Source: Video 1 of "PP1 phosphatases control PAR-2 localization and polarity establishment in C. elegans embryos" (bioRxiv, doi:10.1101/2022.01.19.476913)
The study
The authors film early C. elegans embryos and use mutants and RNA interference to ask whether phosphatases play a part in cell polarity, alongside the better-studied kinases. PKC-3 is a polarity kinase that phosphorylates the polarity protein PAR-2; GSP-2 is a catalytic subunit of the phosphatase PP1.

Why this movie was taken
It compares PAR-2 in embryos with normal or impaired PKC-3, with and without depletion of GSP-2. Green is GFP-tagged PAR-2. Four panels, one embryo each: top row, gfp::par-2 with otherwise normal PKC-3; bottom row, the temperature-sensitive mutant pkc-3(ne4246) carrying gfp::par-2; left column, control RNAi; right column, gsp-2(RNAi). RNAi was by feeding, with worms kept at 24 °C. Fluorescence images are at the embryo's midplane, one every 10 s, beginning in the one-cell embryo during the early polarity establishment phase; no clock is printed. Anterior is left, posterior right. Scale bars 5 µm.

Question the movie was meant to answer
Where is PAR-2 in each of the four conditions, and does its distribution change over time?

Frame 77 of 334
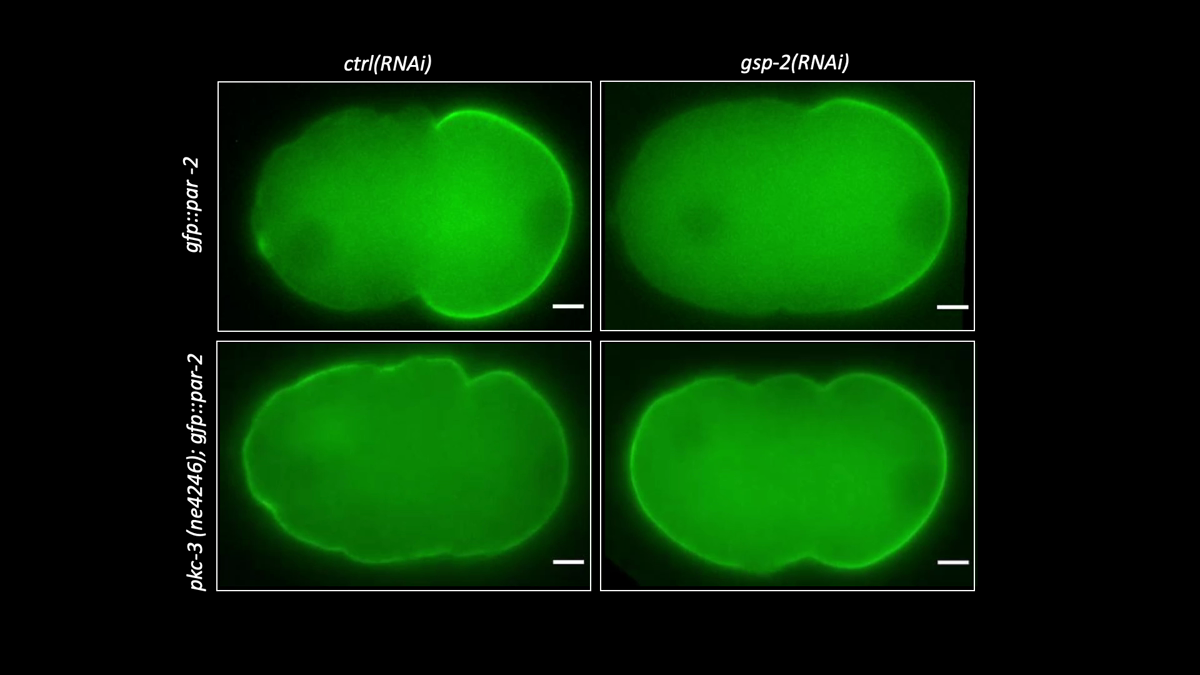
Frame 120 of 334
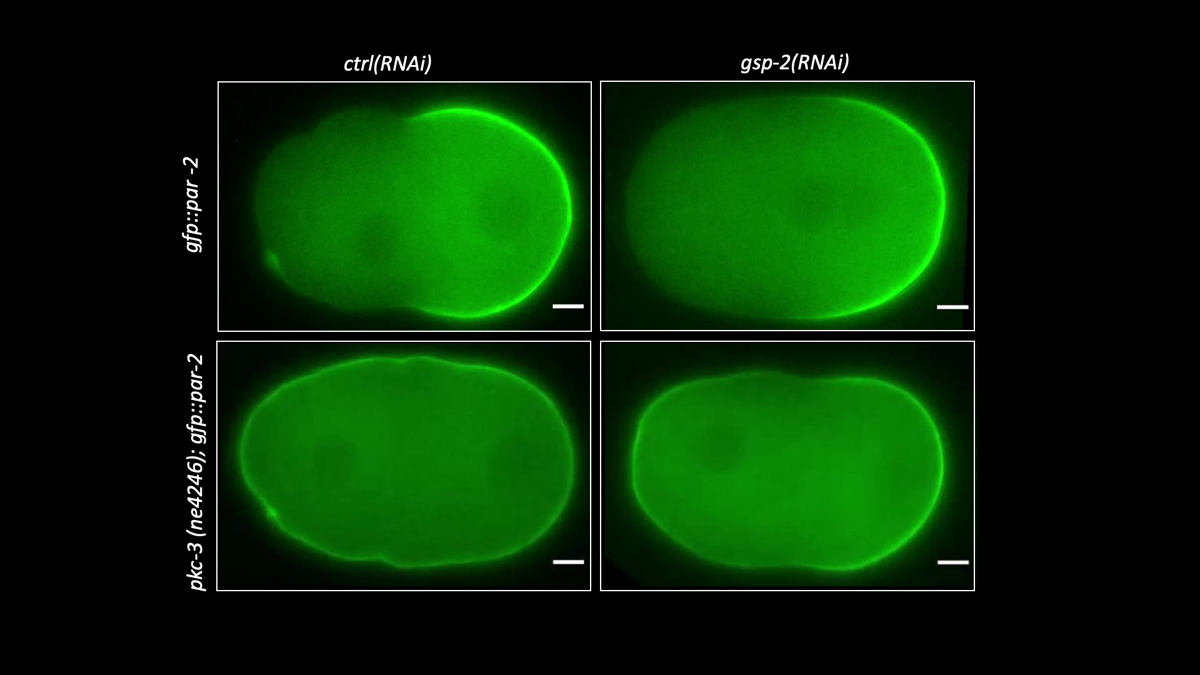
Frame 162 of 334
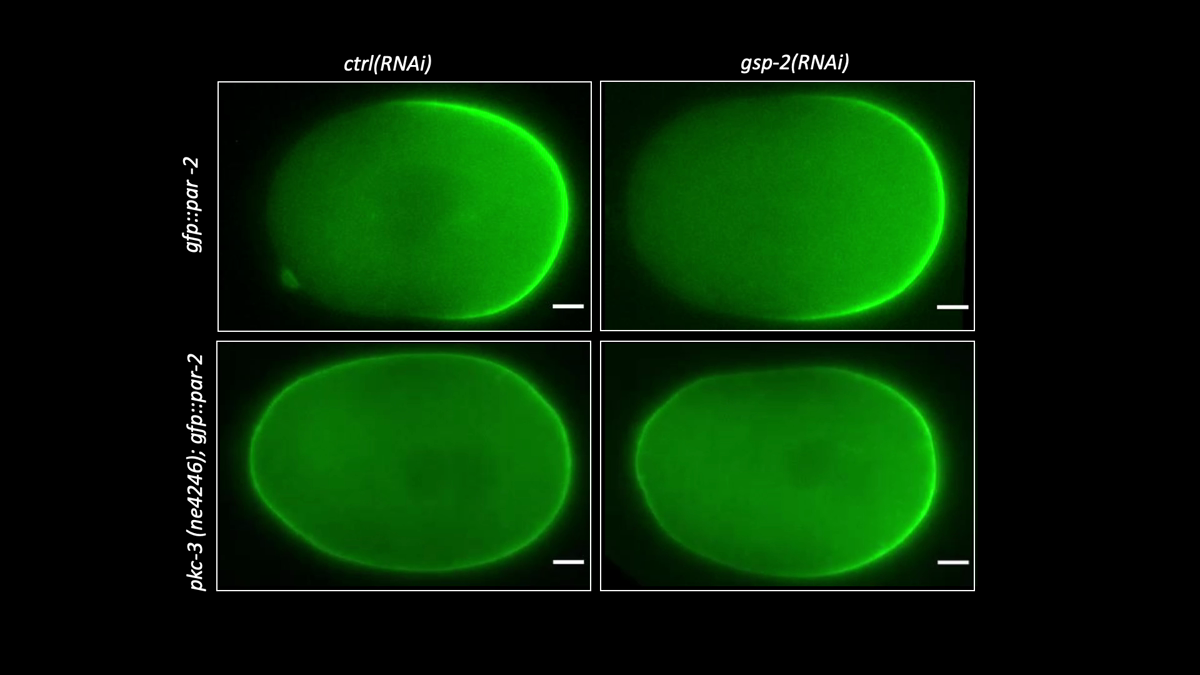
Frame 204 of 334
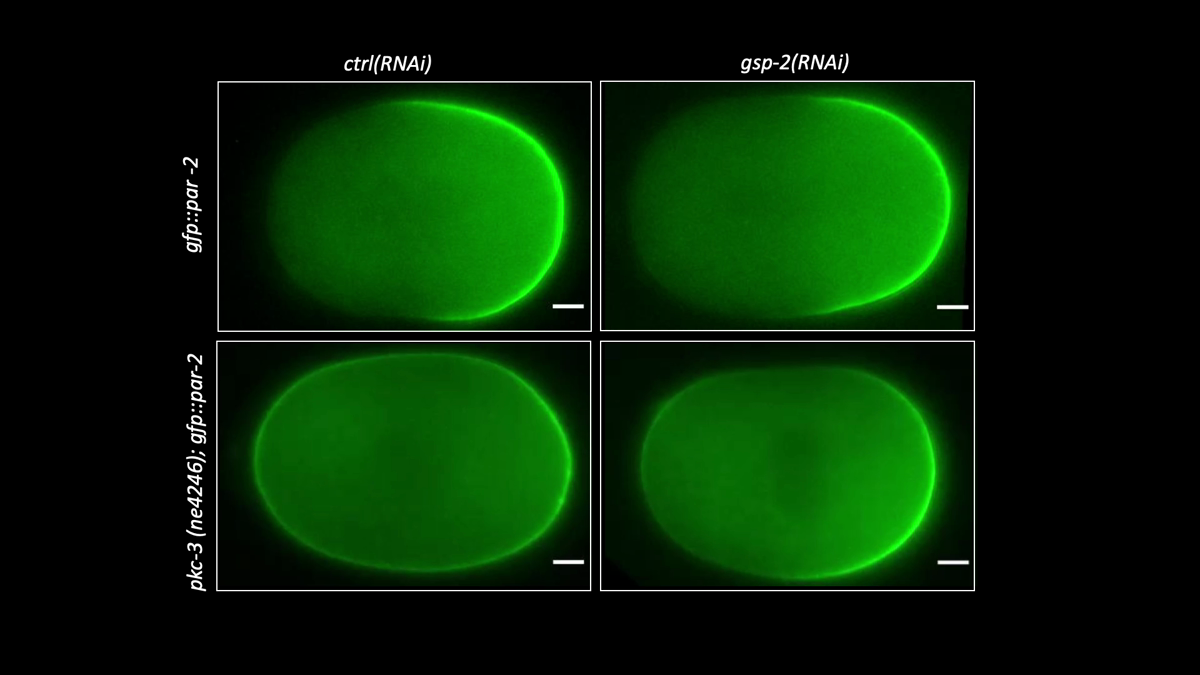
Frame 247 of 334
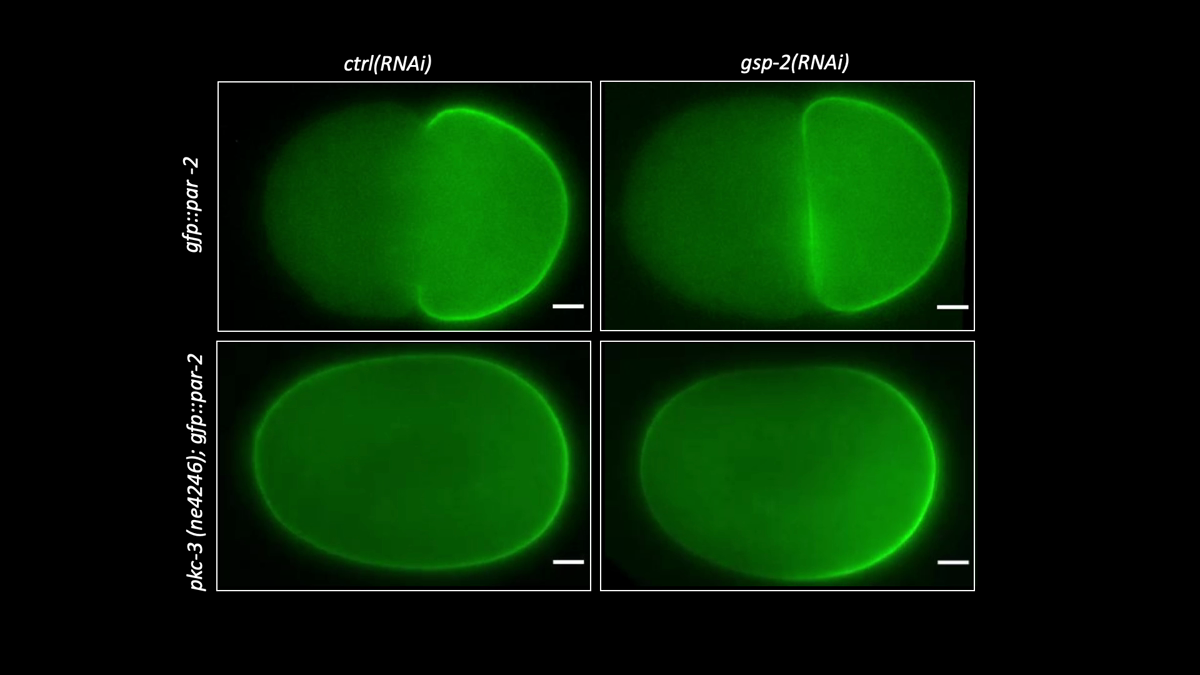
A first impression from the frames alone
Polarity is recovered late: anterior PAR-2 clears after furrows relax, not during establishment. In the frames PAR-2 lines both poles through the whole ruffling and pseudocleavage period. The anterior rim then fades between about 120 and 204 while the cortex is smooth and the pronuclei meet and centre. In the control, PAR-2 is posterior from the start and sharpens during furrowing. Established knowledge: establishment relies on flow-segregated PAR-3/PAR-6/PKC-3, and maintenance relies more on CDC-42-bound PAR-6/PKC-3. Inference: reduced PP1 may rescue only the maintenance-phase reaction, in which residual kinase removes PAR-2 already bound to membrane without strong bulk flow. Polarity would then be recoverable after the normal window. Alternatives are slow accumulation of phosphorylated PAR-2 from the outset, or partial recovery of the temperature-sensitive kinase during imaging.

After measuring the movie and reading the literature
Rescued embryo clears misplaced polarity protein slowly
In the single rescued worm embryo that could be measured, the polarity protein PAR-2 first lines both ends of the cell and then fades slowly from the front, about half of it before the two nuclei meet and half after; three embryos that are not rescued fade less but in the same direction.

What could not be tested comes first: there is one pkc-3; gsp-2(RNAi) embryo on video, with no marker for flow, PKC-3, PAR-6 or CDC-42, and no stage temperature in the Methods passages read. The proposed mechanism, rescue of the maintenance phase only, therefore stays untested.

In that one embryo (1 of 1), PAR-2 lines both poles through ruffling and pseudocleavage. Corrected for bleaching, anterior membrane signal climbs to about 0.16 near frame 99, when the furrow is deepest, and falls to about 0.055 by frame 210, leaving a faint rim. The result holds for five choices of measuring window. This part of the observation is there.

The word 'late' needs narrowing. The posterior pole has the stronger membrane bump from the first time point, and the anterior/posterior ratio drops from 1.13 to 0.86 by frame 105. Three quarters of the total shift is done by frame 162, around pronuclear meeting, and about half of the anterior loss comes before meeting. Clearing runs across late establishment and maintenance. The control embryo is well ahead, at 0.49 by frame 90.

Is the clearing special to the rescued embryo? Three of three pkc-3 mutant embryos without GSP-2 depletion also shift late, to ratios of 0.62-0.70. They keep more anterior signal before cytokinesis, 0.13-0.20 against 0.055. But they peak later, and when each is aligned on its own peak the gap is moderate: 55% retained after 30 time points against 67-86%. Two of them fall close to the floor around cytokinesis. One embryo against three cannot settle this.

The paper reports the endpoint in 18 embryos, with one frame in Fig. 1 and rescued cell-size and PLK-1 ratios in Fig. S1. I found no time course. It does stage a similar late correction in the PAR-2(L165V) mutant and calls its mechanism unknown. The nearest paper opened, on SDS-22, scores a comparable rescue at pronuclear meeting only.

My reading, inferred, is a gradual shift in the balance between weak kinase and reduced phosphatase. Kinase recovery during filming and plain variation between embryos both remain open. The useful next step is cheap: plot the ratio against pronuclear meeting in the 18 double and 15 control recordings the authors already hold. If most doubles clear the front before the furrow relaxes, this embryo was merely slow.

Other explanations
1. Rescue restricted to maintenance, via CDC-42-bound PAR-6/PKC-3 (about 12%). For: anterior signal peaks at the deepest furrow and then falls; CDC-42 loss affects PAR-6/PKC-3 increasingly in maintenance (PMC5563072). Against: 27% of the ratio change by frame 105, 75% by meeting, about half of anterior loss before meeting. CDC-42 not tested.
2. Recovery of the temperature-sensitive kinase during filming (about 18%). For: every pkc-3(ts) embryo shifts late; the Methods passages read give 24 °C incubation and no stage temperature; reactivated PKC-3 can repolarise PAR-2 (PMC9391946). Against: L165V, with normal kinase, shows a late posterior bias too; comparison embryos keep more anterior signal. Not excluded.
3. Embryo-to-embryo variation or stage mismatch makes the double look special (about 15%). For: n = 1; anterior peak 9-19 time points earlier; the gap shrinks on peak alignment. Against: the final level is lower than in all 3 comparisons, and the authors report endpoint rescue in n = 18.
4. Bleaching, refocus, tilt (about 5%). Against: normalised measure, opposite trends at the poles, flat floor in five embryos, inheritance by P1.

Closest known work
Nearest: PMC12714725 (passages read), SDS-22 paper from the same line of work: sds-22(RNAi) gives posterior-enriched PAR-2 in 87.5% of 48 pkc-3(ne4246) embryos at pronuclear meeting, 0% of 42 controls. Same: less PP1 partly restores PAR-2 position. Differs: scored at one stage, through SDS-22. What is left: the time course in the gsp-2 case, and the partial late bias in non-rescued embryos.
Source preprint Fig. 5/Video 7 (opened): late removal of misplaced anterior PAR-2 in L165V; same kind of event, normal PKC-3.
PMC9391946 (passages read): PKC-3 inhibitor washout lets PAR-2 repolarise at the two-cell stage; late recovery known, cause differs.
PMC5563072 (passages read): pkc-3(ts) PAR-2 unrestricted and PAR-3/CDC-42 assemblies; no phosphatase.
PMC6417861 (passages read): weak-flow nmy-2(ts) embryos form one later, smaller posterior PAR-2 domain.
PMC12247770: abstract only.

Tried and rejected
First cortex-minus-cytoplasm measure: biased by edge dimming, replaced. Kymographs to tell a moving boundary from uniform fading: edge failures, not used. Solidity as an automatic stage marker: too flat in several embryos to place cytokinesis reliably, so stages stay as read by eye. Peak-aligned comparison: run as a missing test; it weakened the claim that anterior clearing is selective. Flow not measured: no tracer. My earlier wording 'PP1-independent' and 'stage misalignment unlikely' is withdrawn.

